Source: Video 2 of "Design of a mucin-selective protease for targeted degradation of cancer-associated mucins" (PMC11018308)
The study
The authors work with StcE, a bacterial protease that cuts mucins (heavily O-glycosylated cell-surface proteins), and test what it does to mucin-bearing cells in culture and in mice.

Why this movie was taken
It is one of a pair of movies of MCF10A human mammary epithelial cells carrying a doxycycline-inducible MUC1 ectodomain (MUC1 without its cytoplasmic tail), which gives the cells a bulky surface coat. Cells were freshly seeded on standard tissue culture plates in complete medium with 200 ng/ml doxycycline, with or without 1 nM StcE, at 37 °C and 5% CO2. The caption does not say which condition this file shows, so the treatment is unsure. It is a single panel of label-free, greyscale transmitted-light images from an IncuCyte; there are no fluorescent markers. Images were taken every 30 min for 18 h; the clock is at lower right. Scale bar 400 µm; printed field 1.75 x 1.29 mm.

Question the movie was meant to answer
How do the shape, attachment and number of MUC1-expressing cells on a standard culture surface change over 18 h, in the presence or absence of StcE?

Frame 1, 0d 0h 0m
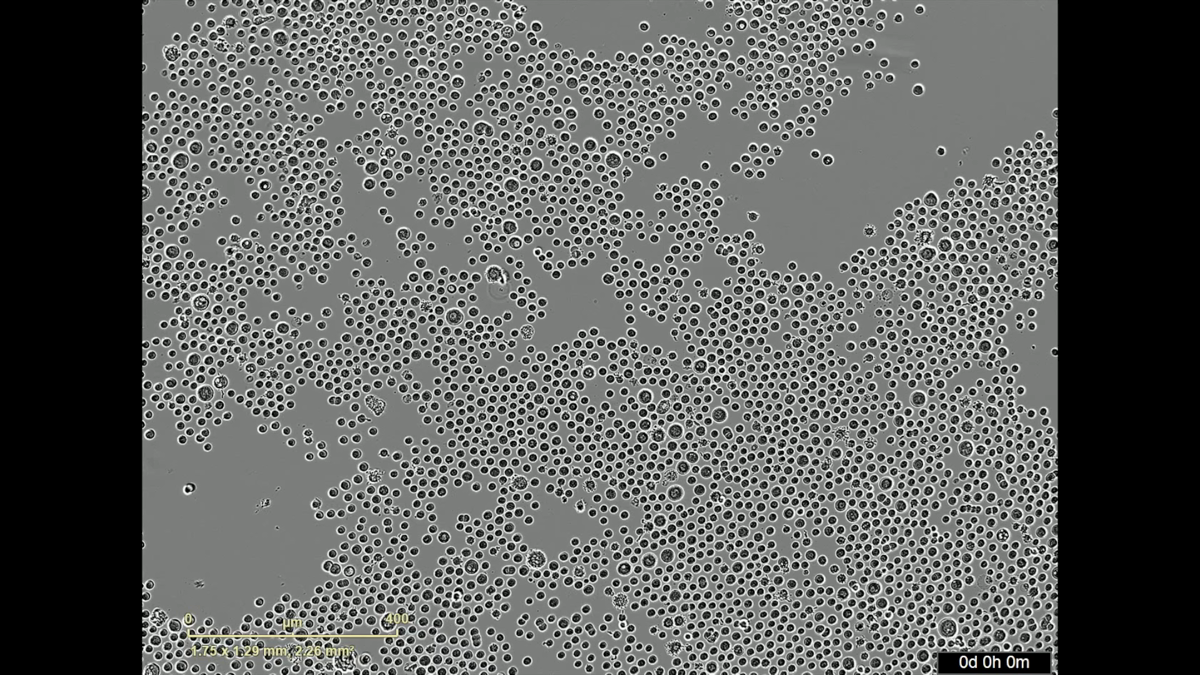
These are MCF10A mammary epithelial cells, which normally settle from suspension, bind adsorbed matrix proteins through integrins, spread by pushing out actin-driven lamellipodia, and join neighbours through E-cadherin into flat islands. Here doxycycline drives a MUC1 ectodomain without its cytoplasmic tail, so any effect should come mainly from the coat's physical bulk rather than from tail signalling. In other work, such long, heavily O-glycosylated, sialylated mucins stand well beyond the reach of integrins and cadherins, hindering close contact; dense coats can leave cells rounded or floating. StcE cuts the mucin backbone at glycosylated sites, so it should thin this barrier and restore adhesion. The movie tests whether the cells attach and spread or stay rounded.

At time zero the cells are freshly settled and unspread: almost all are separate, phase-bright-rimmed spheres roughly 15–20 µm across, with no visible lamellipodia or epithelial sheets. They lie in crowded patches around bare plastic, probably reflecting uneven settling. Narrow gaps persist between many neighbours, which might reflect mucin repulsion but equally suits cells that have not yet adhered. Scattered ragged, granular bodies are probably dying cells or blebbing cells damaged during detachment; a few cells are much larger. Rounding is expected just after seeding in either condition, so this frame cannot reveal whether StcE is present.

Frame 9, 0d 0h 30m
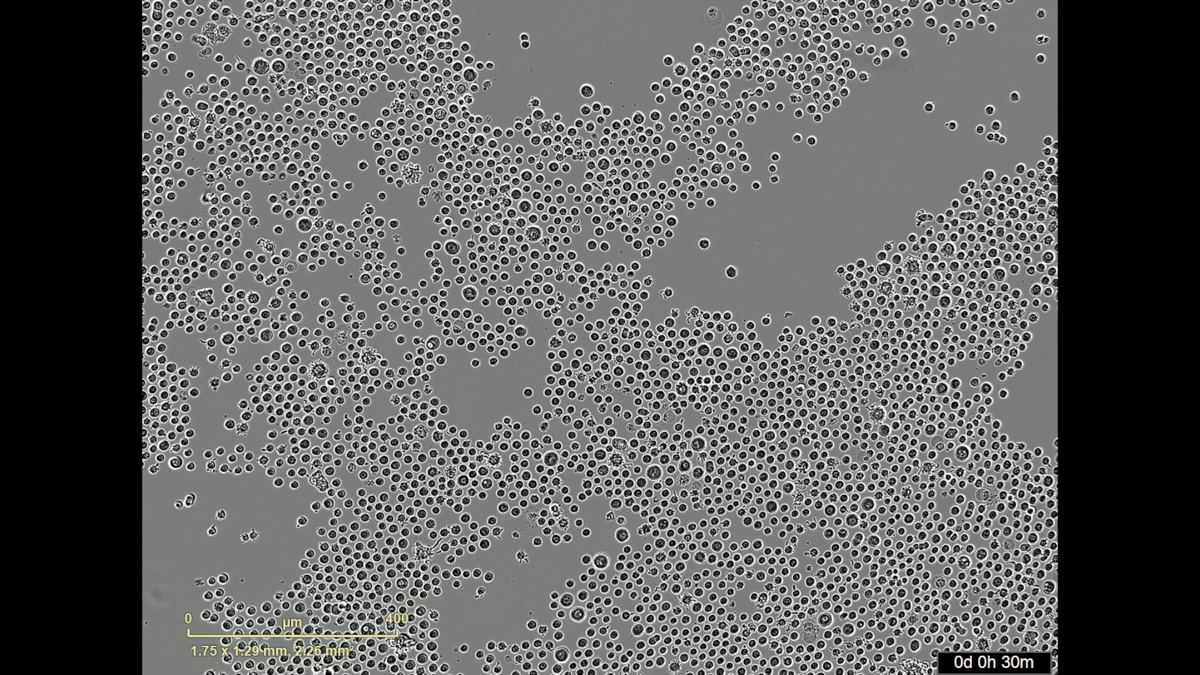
The cells are still poorly anchored half an hour after the first image, and the population has been carried about rather than migrating. The crowded patches have been rearranged, bare areas have opened, merged or changed outline, and I cannot match most cells to their earlier positions. Because the patches changed shape, a simple shift of the field cannot explain this. Round cells without lamellipodia could hardly crawl so far in 30 min, so medium currents or plate movement probably pushed them, meaning few integrin bonds are yet bearing load.

More cells now have knobbly or ragged edges, especially within the crowded patches. This is probably blebbing, where the membrane bulges from a contractile actin cortex. In other cells blebbing can precede spreading, but it also accompanies injury and death. Neighbours remain separate, with no joined sheets. This fits a repulsive mucin coat, but also ordinary early attachment, so the treatment remains undecided.

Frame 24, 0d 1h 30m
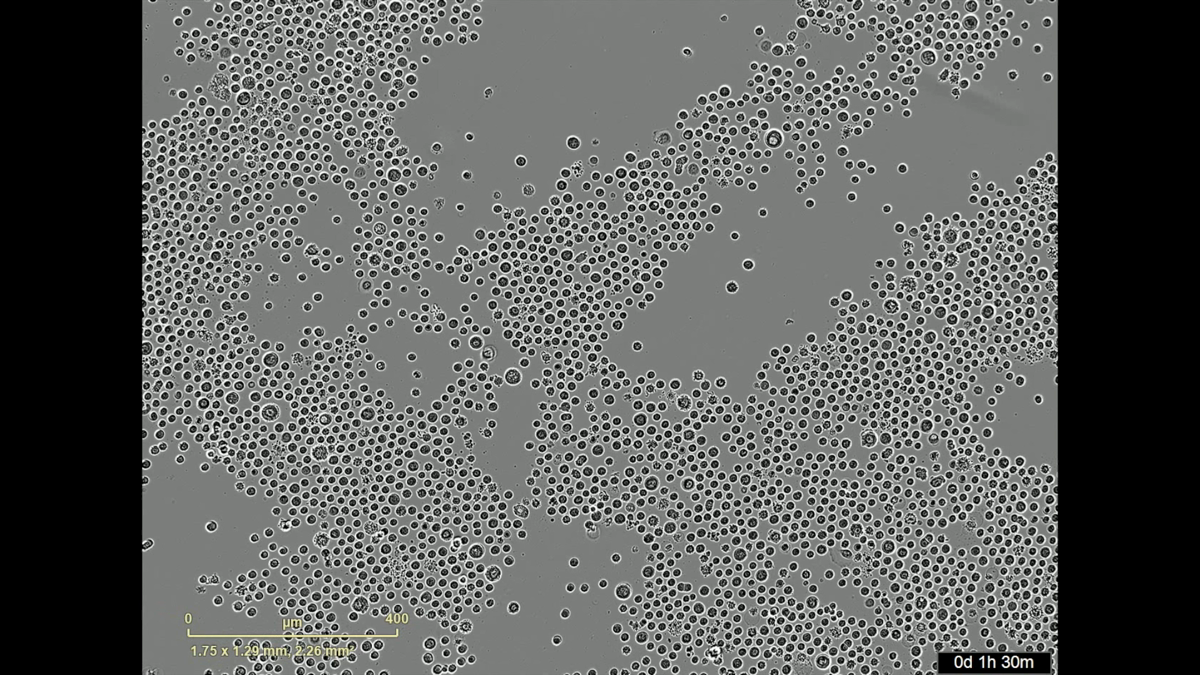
The cells still have no firm grip on the plastic 90 min into the recording. Whole patches shift at both half-hour steps: the upper bare area pushes down into the crowd, and a gap opens in the band that had linked the left and central groups. Cells also gather into a denser central raft, yet show no lamellipodia, so fluid or plate motion probably still carries them.

Within the raft the cells pack in a nearly regular array but stay separate spheres, with no flattened contacts. That suits a coat holding membranes apart, though bright phase halos exaggerate the gaps. The study's other recording, at the same scale, clock and similar starting density, has lost about half of its bright round cells to spreading by this time, against roughly one in eight here. If that dish is the StcE-treated partner, the delay points to an intact mucin coat in this one, but neither movie is labelled.

Knobbly outlines were common at 1 h, but many cells now look smoother, so this is probably reversible blebbing or a focus difference rather than spreading death.

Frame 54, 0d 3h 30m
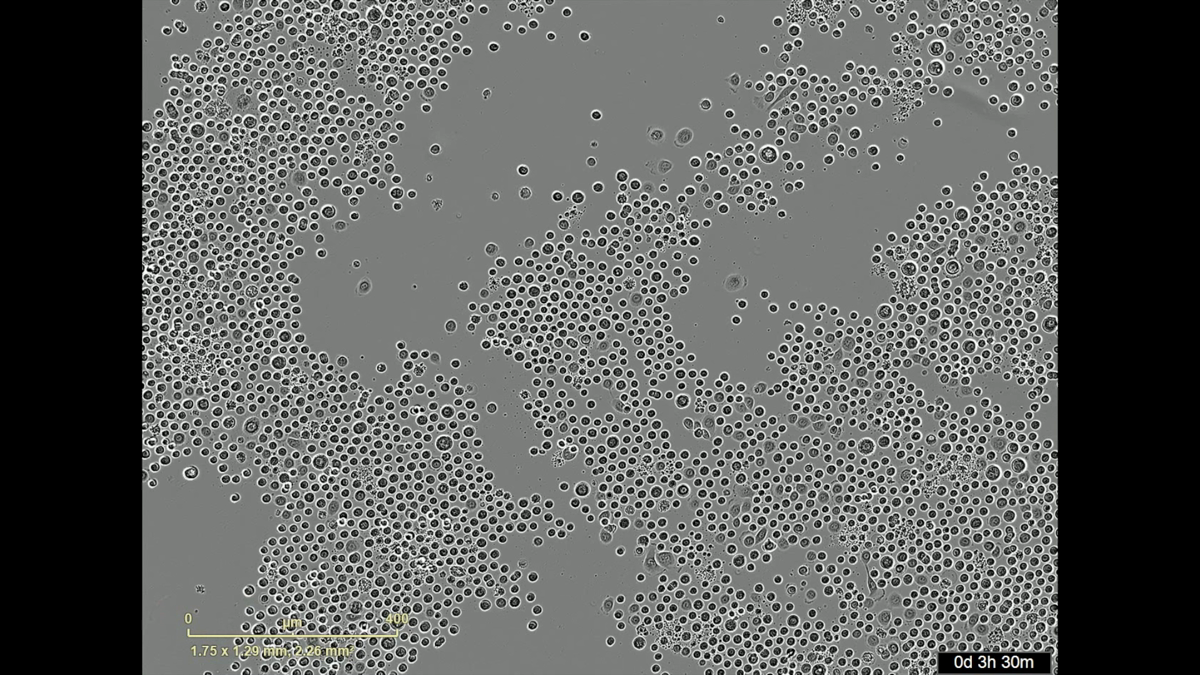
A small minority of cells has begun to grip the plastic, while most remain round and loosely held. By 2 h 30 min a few cells have lost their bright rim and become greyer, broader ovals. By 3 h 30 min more have appeared, including some spindle-shaped cells at the edges of and within the crowds. One flattened cell in the bare area left of the central raft holds its place from 2 h 30 min onward while the round cells around it shift, so its integrin bonds probably now bear load and let actin push the membrane outward.

The other cells still drift as rafts, clearing that bare area and reshaping the lower-left crowd, without joining into sheets. The early spreaders may carry less MUC1, since induction often varies between cells, or more StcE-trimmed coat. The slow majority still leans toward an intact coat, but high crowding could also delay spreading. Clusters of granular fragments have become more conspicuous among the round cells, probably debris from dying cells swept together.

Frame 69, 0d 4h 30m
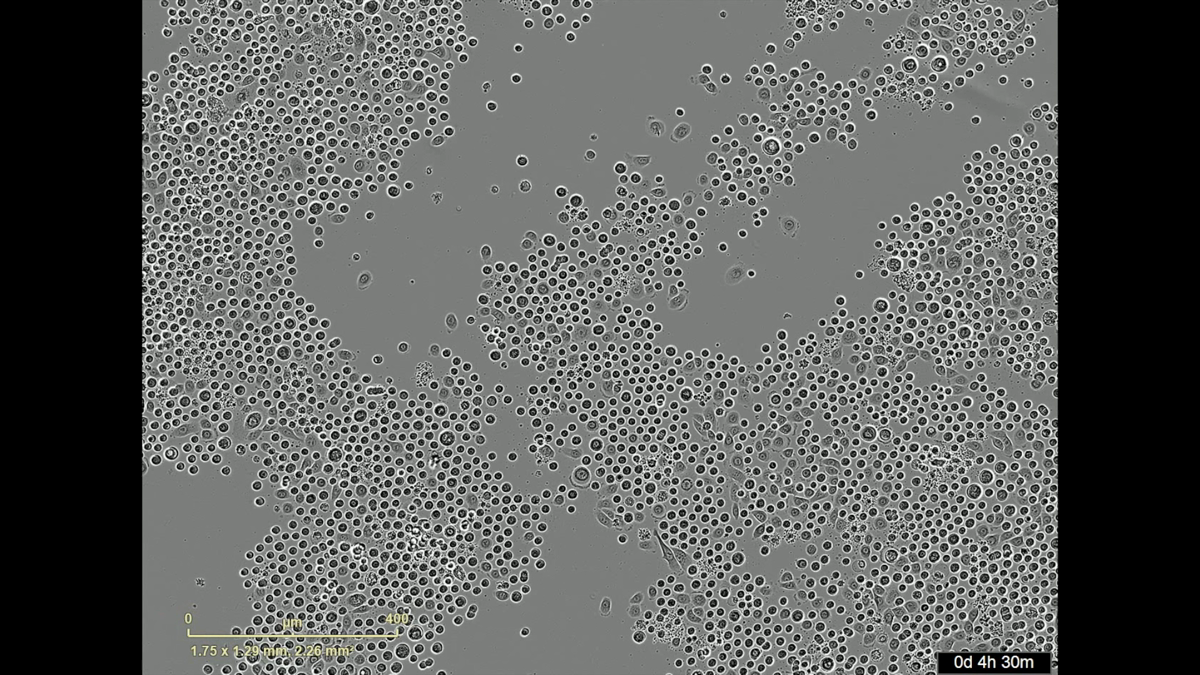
More cells are now converting from loose spheres to anchored, spreading cells, though most are still round. One cell left of the central raft shows the switch in place: bright-rimmed and round at 3 h 30 min, it is a greyer, elongated oval an hour later in the same spot. Other flattened cells in the bare areas also stay put, while round neighbours are still carried along and partly close the channel between the central and lower-left crowds. This mobility contrast suggests that integrin bonds to the plastic now bear load in the spreaders, letting actin push the edge outward.

Flat and spindle-shaped cells also multiply inside the lower-left and lower-right crowds, so crowding alone does not block spreading, while some isolated cells remain round. Cell-to-cell differences in coat density, probably from uneven MUC1 induction, could explain this split. The flat cells remain mostly single, without clear epithelial islands. About three quarters of the starting number of round cells remain, whereas in the study's other recording nearly all cells, including crowded ones, are already flat at 4 h 30 min. If that is the StcE-treated partner, these cells probably kept most of their coat.

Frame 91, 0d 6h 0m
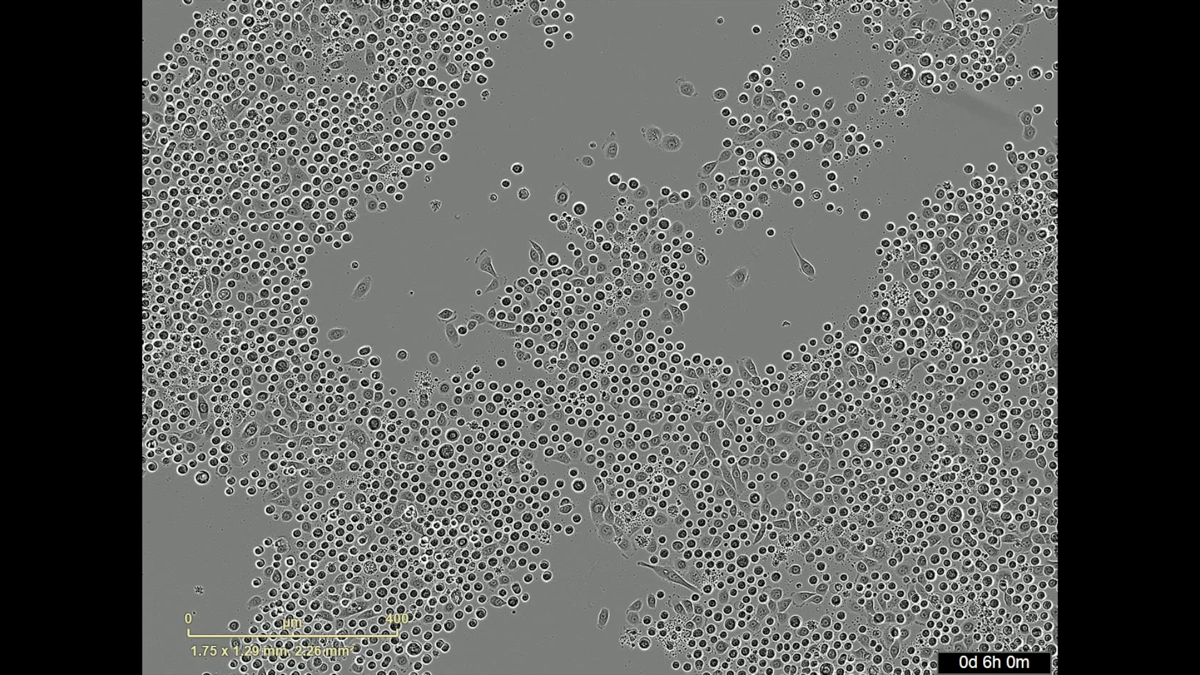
The attached cells are now moving from spreading to polarising and crawling. In the bare area right of the central raft, a flattened cell becomes pointed by 5 h, stretches by 5 h 30 min, and ends as a teardrop whose body has travelled roughly 80 µm. Its thin tail still reaches back almost to its starting place, while a flat neighbour barely moves. This is probably actin pushing the front forward while old rear adhesions release slowly, so this displacement is genuine migration rather than drift.

Flat cells also multiply through the crowds, some wedged between round ones, and fan-shaped and elongated cells now fringe the central raft's left edge. Where they meet, some border one another, but E-cadherin junctions cannot be judged here. Round cells remain the majority and rafts still shift, closing the channel between the central and lower-left crowds. The gain in spreading is steady but slow: about two thirds of the starting number of round cells persist, while almost none do in the study's other recording at this time. Spreading by some cells therefore does not weaken the case for intact coats on most; uneven MUC1 induction could explain why a minority escapes.

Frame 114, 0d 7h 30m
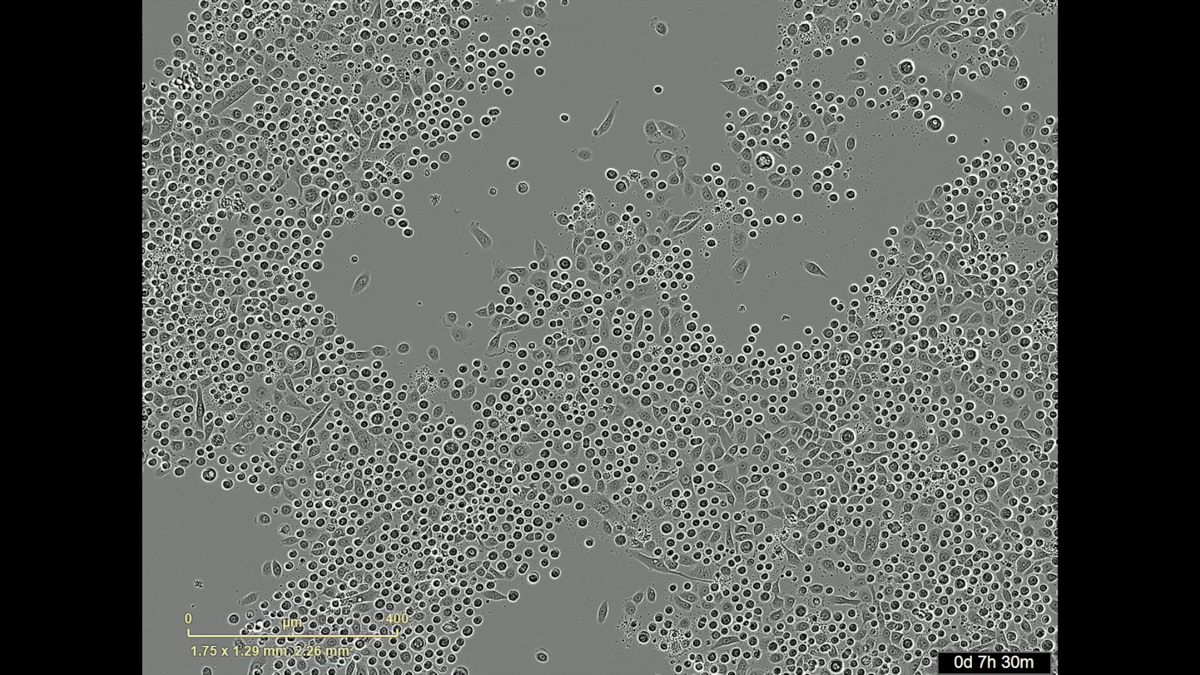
The cells are anchoring in growing numbers, and in the right-hand crowd many flat, angular cells now abut one another in patches instead of standing alone. This probably reflects integrin-supported spreading until neighbours meet. E-cadherin junctions may be starting there, but direct contact does not prove them. More flat and spindle-shaped cells have also appeared in the upper-left crowd, while much of the lower-left crowd remains round.

The teardrop cell in the right bare area draws its long tail in by 7 h, ending as a short spindle with little net advance. Its rear adhesions probably released and let actomyosin contraction pull in the tail. Nearby, a string of round cells beside a flat cell arrives by 6 h 30 min and has moved off by 7 h 30 min, while the flat cell stays put, so many round cells remain unanchored.

The coat, if intact, is therefore not an absolute barrier. In the study's other recording spreading is essentially complete within the first hours, so this slow recruitment suits attachment despite a persisting mucin coat better than prompt StcE trimming, although the treatment labels are unknown.

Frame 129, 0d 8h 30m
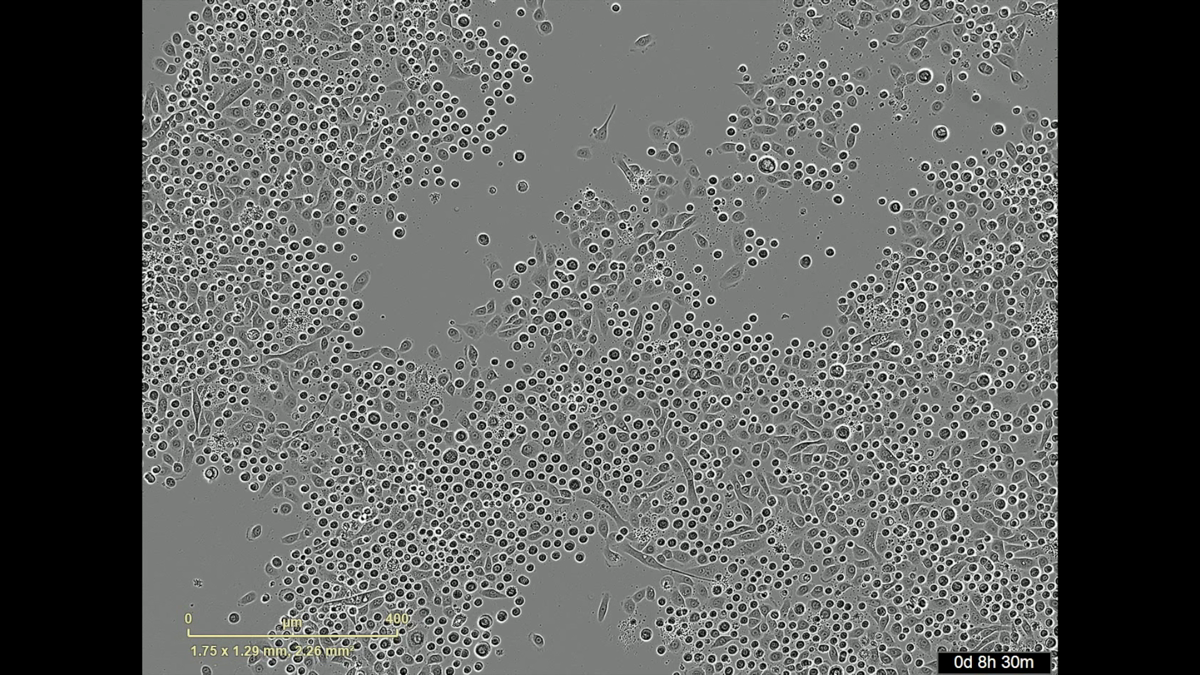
Attachment is still spreading through the population, but in some cells it is reversible. The teardrop cell in the right bare area, which had shortened to a spindle, has a bright round cell within about 20 µm of its last position by 8 h, still there at 8 h 30 min. A spindle in the left bare area is likewise replaced by a round cell between 8 h and 8 h 30 min. Both have probably rounded up in place, either for mitosis, when adhesions are dismantled and the cortex stiffens, or through losing grip; a drifting cell taking over each spot is less likely. Neither has visibly divided.

Round cells still move as loose rafts: the left crowd's edge advances tens of micrometres to reach a flat cell that stays fixed. Where the left and lower-left crowds meet, more cells become broad or stretched, with round cells interspersed. This mixture suits uneven MUC1 induction, with the more thinly coated cells spreading first; partial trimming could look similar.

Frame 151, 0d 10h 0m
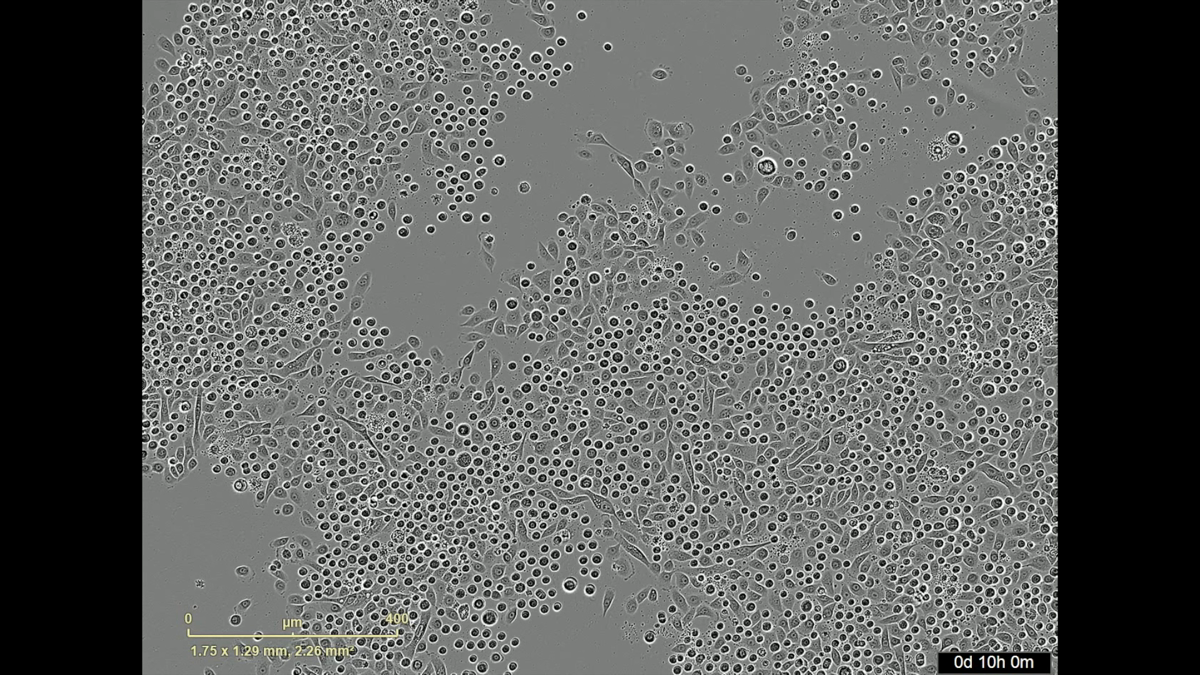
The attached cells are now probably proliferating as well as spreading. The cell that rounded up in the right bare area is replaced at 9 h by two small cells joined by a narrow waist. These become a slender end-to-end pair at 9 h 30 min, and by 10 h two cells lie roughly 110 µm apart. That order suits mitosis, with the daughters re-adhering and crawling apart, so it favours division over loss of grip as the reason for rounding, although 30 min gaps leave some doubt. In the left bare area the large round cell is also gone at 9 h 30 min, replaced by a smaller round body beside a small flattening cell, both still there at 10 h. They may be two daughters, or a re-flattened cell with a small round cell drifted onto it.

Spindle-shaped and angular cells keep multiplying where the left, central and lower-left crowds meet, some touching end to end. Unanchored round cells still shift in rafts, packing along the lower edge of the right bare area. Anchorage and division do not identify the treatment, because cells with low MUC1 or trimmed coats could both do this.

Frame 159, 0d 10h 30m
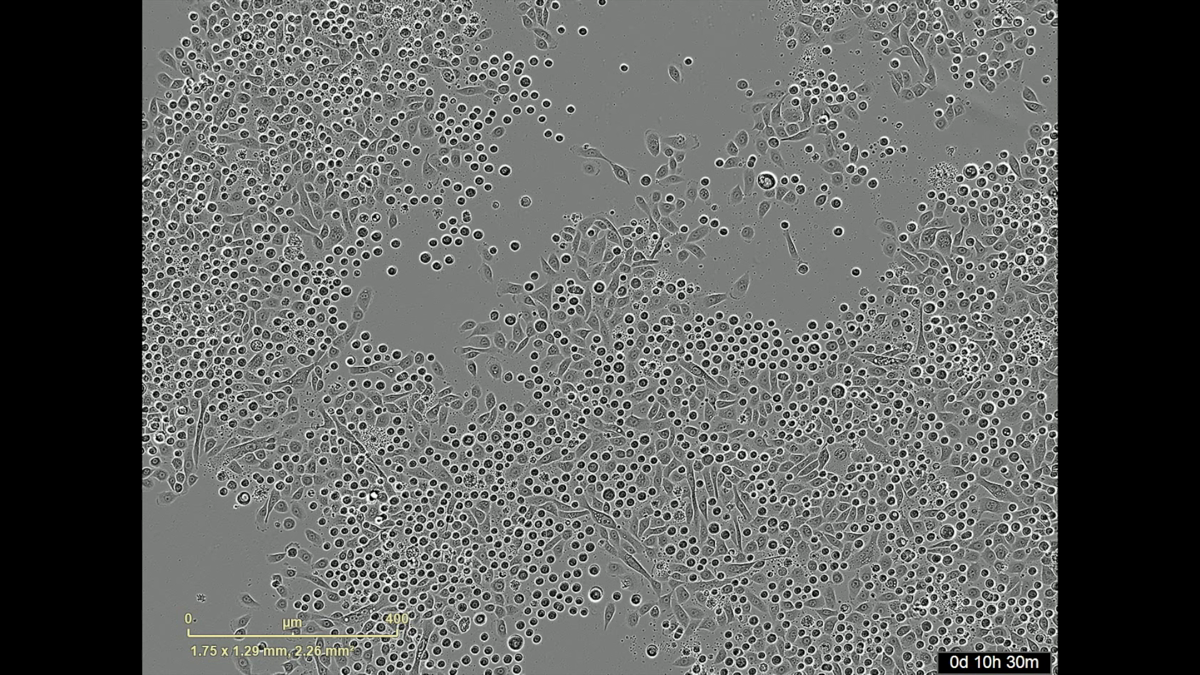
Adhesion is now letting more cells stretch and pull on the plastic, while many others still cannot hold their place. The whole field has shifted by about 30 µm, so only movement relative to fixed cells counts. By that test, round cells beside the left crowd have drifted apart and left a new gap, while nearby flat cells stay put. The array below the right bare area is still round.

In the right bare area, one of the two presumed daughters has stretched into a long wedge where it lay. The other has left its place, and a rounded cell with a ruffled rim now touches the wedge's lower end, so the sister has probably crawled back about 65 µm to meet it. A smooth round cell at the other end lacks such a rim and probably drifted there. The division reading still stands, though identities rest on single half-hour steps.

A spindle at the right crowd's margin has lengthened to roughly 90–100 µm, probably through front protrusion against firm rear adhesions. Nearby, a compact granular body has become more diffuse, probably a dead cell breaking up.

